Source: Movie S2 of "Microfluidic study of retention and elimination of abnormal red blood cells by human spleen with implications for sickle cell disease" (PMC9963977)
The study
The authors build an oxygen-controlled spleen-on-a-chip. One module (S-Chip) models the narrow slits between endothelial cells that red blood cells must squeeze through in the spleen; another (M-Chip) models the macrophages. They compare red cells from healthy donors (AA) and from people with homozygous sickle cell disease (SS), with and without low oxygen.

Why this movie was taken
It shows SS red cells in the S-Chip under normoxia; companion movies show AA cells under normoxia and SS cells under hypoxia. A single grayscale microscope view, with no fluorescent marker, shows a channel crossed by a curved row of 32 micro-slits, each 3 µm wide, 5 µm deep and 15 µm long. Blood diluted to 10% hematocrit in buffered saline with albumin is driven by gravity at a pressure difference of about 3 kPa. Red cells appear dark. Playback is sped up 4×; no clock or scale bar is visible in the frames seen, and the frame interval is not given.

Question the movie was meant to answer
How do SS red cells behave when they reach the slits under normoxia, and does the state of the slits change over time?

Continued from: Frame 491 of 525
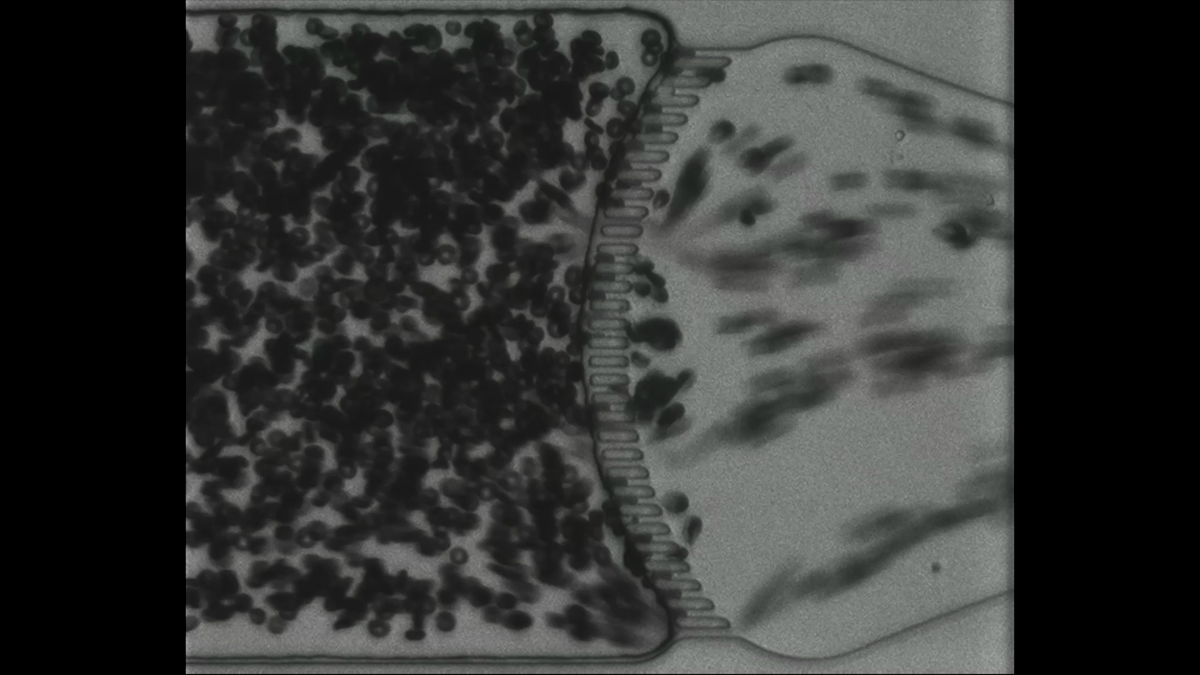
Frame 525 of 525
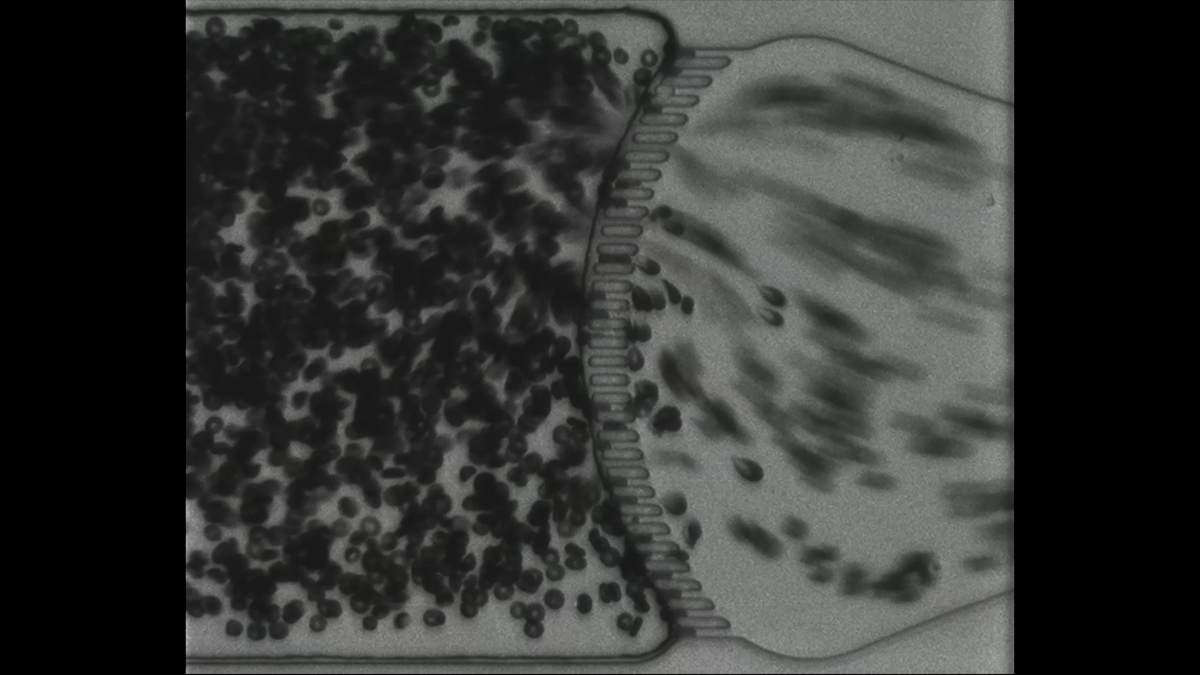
Obstruction has switched ends. Almost as soon as the interval began, the faltering end resumed fast flow, its cells blurring into the entrances and leaving long streaks, while the opposite end stalled and stayed so. There, lodged cells already blocked slit after slit, and the last conducting slit at the corner stopped passing cells in the same frame that the stream died. Sickle cells now sit sharply resolved and almost motionless before it, many pale-centred, while outlet streams curve toward the empty side. Within a few frames, two slits on the recovering side cleared. Such close timing favours a shared pressure disturbance, although one event may have triggered the others; a further slit on the recovering side cleared later, adding to its stream.

The middle exit clumps shrank at the same time and more streaks pass between them, so many of those cells were only loosely held. The slits behind did not simply reopen: several in the middle took in newly lodged cells. The outermost pair remains.

Tethering gains further support: two adjacent teardrop cells swung sideways with the turning flow, then held position, and another crept downstream as neighbours streaked past. All trail tapered ends upstream, probably attached by stretched membrane.

By the end, lodged oxygenated SS cells occupy about half of the slits, unevenly and changeably, without clogging the whole filter.

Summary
A pressure difference drives oxygenated SS red cells against rigid 3 µm slits, and a cell passes only if its membrane, interior and skeleton let it fold. At frame 1 the filter was almost empty, with one compact cell at a mid-row exit. By frame 133 supply had risen sharply, most cells still cleared, and three or four slits held a motionless cell in their entrance half. Blocked slits then rose to about seven (frames 187 and 227), ten (frame 293) and twelve (frame 359), as older plugs cleared and more formed. Cells slowed before the middle while those heading for the ends stayed fast.

By frame 425 about half of the slits were blocked, and one end had stalled. It recovered when slits cleared, then faltered by frame 491. By frame 525 it ran fast again, while the opposite end had lost its last conducting slit and stalled. Other cells clung at the exits and in the open outlet. The filter never clogged completely.

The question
Most SS cells appear to pass under normoxia, since streaks leave the slits throughout (frames 133, 293, 525). A minority lodges inside slits from about frame 100. The slits do change state: individual plugs clear, some after very long holds, but blocked slits accumulate from none to about half (frames 133–525), and which end stalls depends on which slits are full.

In the companion AA movie, only two or three slits stayed blocked by its end despite a denser inlet, so lasting slit plugs are mainly an SS feature in this pair. AA cells also cling at exits and in the outlet, so those cells are not evidence of sickle stiffness. In the hypoxia movie SS cells pack in front of the whole row and outflow almost stops, so normoxic retention is far milder. These are single movies. Supply rose strongly here, so cells retained per cell arriving cannot be judged, and the cause of each plug, stiffness or lost spare membrane, is inferred.

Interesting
1. Teardrop cells in the open outlet swung round with turning streams and held or crept, tapered ends upstream (frames 438–525). I am fairly confident they are tethered by membrane. Similar cells in the AA movie suggest ordinary adhesion under shear, as seen on glass (PMC8228733). Changing the wall coating or albumin would test it.

2. Separate slits cleared or filled within a few frames of each other (frames 438, 490–493), and the ends swapped states. A shared pressure disturbance, or one release triggering another, could explain it; I have low confidence in either. Recording pressure while tracking single slits would separate them.

3. Pale-centred discs, apparently deformable, waited at ends whose slits held lodged cells (frames 425, 525). A few stiff cells may detain healthy-looking ones, which in a spleen could lengthen exposure to macrophages. I am moderately confident. Mixing labelled AA cells with density-sorted SS cells would test it.

